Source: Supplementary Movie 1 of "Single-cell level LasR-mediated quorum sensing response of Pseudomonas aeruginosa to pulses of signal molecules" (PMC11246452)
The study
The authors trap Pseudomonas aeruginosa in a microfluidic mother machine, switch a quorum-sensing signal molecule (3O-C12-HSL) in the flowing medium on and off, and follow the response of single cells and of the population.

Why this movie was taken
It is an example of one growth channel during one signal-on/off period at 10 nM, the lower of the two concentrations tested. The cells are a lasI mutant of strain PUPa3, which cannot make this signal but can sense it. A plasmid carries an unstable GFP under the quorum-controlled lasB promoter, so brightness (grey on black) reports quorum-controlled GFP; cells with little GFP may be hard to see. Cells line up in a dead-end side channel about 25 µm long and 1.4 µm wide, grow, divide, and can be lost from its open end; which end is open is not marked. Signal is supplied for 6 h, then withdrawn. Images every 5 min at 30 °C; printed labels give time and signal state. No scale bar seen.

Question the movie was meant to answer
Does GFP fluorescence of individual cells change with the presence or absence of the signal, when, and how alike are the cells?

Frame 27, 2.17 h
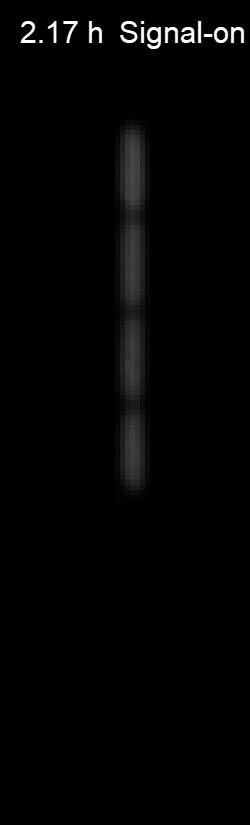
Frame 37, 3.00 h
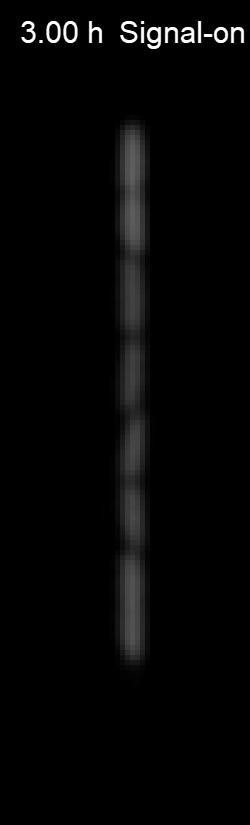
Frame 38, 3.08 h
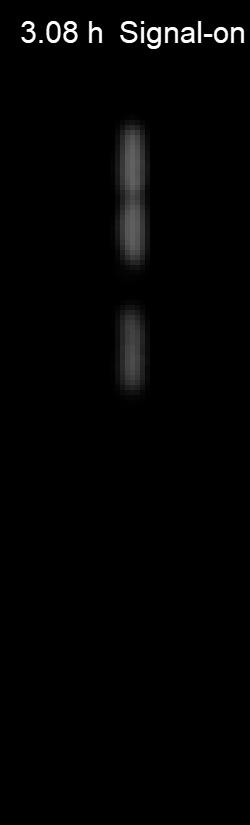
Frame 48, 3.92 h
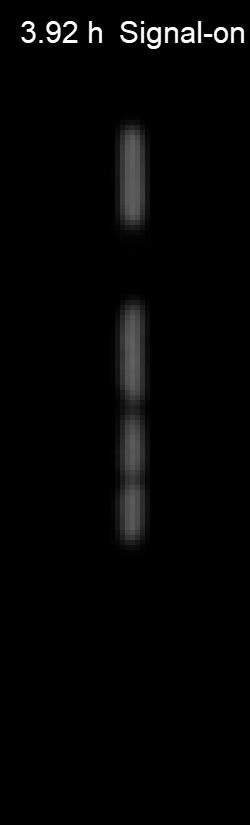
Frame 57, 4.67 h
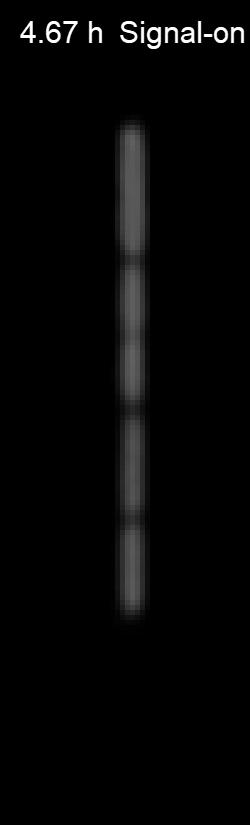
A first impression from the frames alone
Length at division rises while the signal is on, then falls by nearly half after withdrawal. Seen: in the closed-end lineage, septating length grows by roughly a third from about 1.4 h through 3.0 h to 5.2 h. It is then much shorter at about 7.4 h and 8.75 h. The next cell dividing at 10.67 h is only about half the 5.2 h length. Divisions also come faster for a while: cycles of about two hours around 3.0-5.3 h become about 1.0-1.4 h after withdrawal. The closed-end lineage elongates about equally fast from 5.25 to 7.25 h, so the first shrinkage is not simply slower growth. Dimming shortens apparent cell ends, but only by a small part of this change. Inference: cells may divide reductively as quorum output or reporter burden is relieved, or division may catch up after a delay under signal. A hidden change in medium or nutrients is also possible. The notes mention cycle timing but not this trend in size.

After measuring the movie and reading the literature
Cells divide shorter after signal removal, cause unproven
In this one channel bacteria divided at clearly shorter lengths after the signal was removed than before, but the rise under signal is seen only in the innermost lineage, and nothing available separates signal removal from a general decline in growth conditions or a disturbance at the medium switch.

The fall in length at division is real in this channel. The rise is limited to one lineage, and the cause cannot be told, because no channel without signal and no lasR mutant was filmed.

The movie's brightest cells sit on a grey ceiling between about frames 40 and 86, which hides young septa. Timed on the unclipped flanks, the innermost cell divides at about 23, 25, 28, 27, 21 and 17 native pixels at 1.4, 2.9, 4.9, 6.4, 7.4 and 8.75 h. That is a rise of a quarter and a fall of about 40%. The 6.4 h division, missed by the first reader, is still long 25 minutes after withdrawal. Growth is 0.41-0.48 per hour until frame 89 and fades to almost zero by 11 h, so the first shortening is not slow growth.

Counting other cells changed my view. Seven of eight non-mother divisions under signal are longer than all ten afterwards (means 20.8 and 16.4; 22.8 and 18.7, n=5 and 9, at a stricter setting). Among them length neither rises nor falls while signal is on. So the drop is shared and rather step-like, while the rise is not shared. These are related cells in one channel, effectively one experiment.

The paper's averages point the other way. Fig. S7 shows mean length at 10 nM peaking near 2.5-3 h and falling with no clear step at 6 h, with elongation declining from the start. At 1 µM cells shorten under signal and stay short. S7 includes only cells bright enough to segment, which may bias its early part. In movie 2 the second withdrawal brings no drop at any of three settings (15.0-15.6 to 15.8-16.2 pixels); the first depends on the setting.

I therefore put a general decline of growth conditions first (about 50%), with a long cycle and short cycles after it in the innermost lineage. Its weakness is the step. A disturbance at the syringe change is next (about 20%; a 1 pixel shift at frames 74-75), then relief from quorum output or GFP burden (about 15%), chance in one family (10%) and clipping (5%). Short cycles with little added size before growth slows are what a model predicts for nutrient downshift (PMC10163005), but no nutrient change is known here.

Mean length over time is in the paper; length at division is not in anything I opened. Left as new is a sharper drop in one channel. A signal-free channel with an independent cell marker would settle it.

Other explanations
1. Disturbance or altered supply at the syringe switch, about 20%. For: the step falls between 6.4 and 7.1 h; 1 px shift at frames 74-75; near-synchronous short divisions. Against: listed media differ only in signal; no clear step in S7; no drop at movie 2's second switch. Not tested directly.
2. Relief of quorum output or GFP burden, about 15% (raised after the count). For: 7 of 8 signal-on non-mother divisions exceed all 10 later ones, and growth is unchanged at first. Against: no rise with time in non-mother cells while GFP climbs; 1 µM cells, with more output, are shorter on average (S7); no drop at movie 2's second withdrawal; GFP still high at 7.3 h.
3. Chance in one related family (delay, then catch-up), about 10%. For: one channel, clonal cells; rise in one lineage only. Against: shortening persists to 10.6 h.
4. Clipping and dimming alone, about 5%. For: the cap ends as the lengths fall. Against: early unclipped divisions (before frame 36) are 19.5-21 px, still longer than most late unclipped ones, and the flank series keeps the trend.
Light damage is a candidate within the leading account: 100 ms every 5 min at full lamp. Not tested; cells in movie 2 survive 44 h.

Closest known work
PMC11246452 (opened; source): mean cell length over time in 57 channels at 10 nM declines from about 3 h. Left as new: a per-division drop in one channel, larger and more step-like than the mean, and first at unchanged growth.
PMC10163005 (opened): model predicting that on nutrient downshift bacteria transiently divide sooner with less added volume. Same pattern as the mother's 7.4 h division; differs in species and in a known nutrient change.
PMC7193368 (opened): violet/blue (CFP) excitation arrests growth in B. subtilis, E. coli and Caulobacter; other species, wavelength and dose.
PMC13018629 and PMC8009875 (openings only): batch-culture size dynamics on moving between stationary and fresh medium.
Hits of checks showed no study linking LasR signal withdrawal to length at division.

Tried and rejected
My first version said outer cells under signal already divide as short as later ones, from two cells at 4.9 h. The full count contradicts this, 1 of 8 overlapping, and it is withdrawn. Swelling and slimming of inner cells is rejected as biology because grey levels are capped. Detectors of a check missed most non-mother divisions and were replaced by checks. Matching Movie 1 to S3 c10 failed. Movie 2's first withdrawal is not interpretable, as its result changes with the setting.

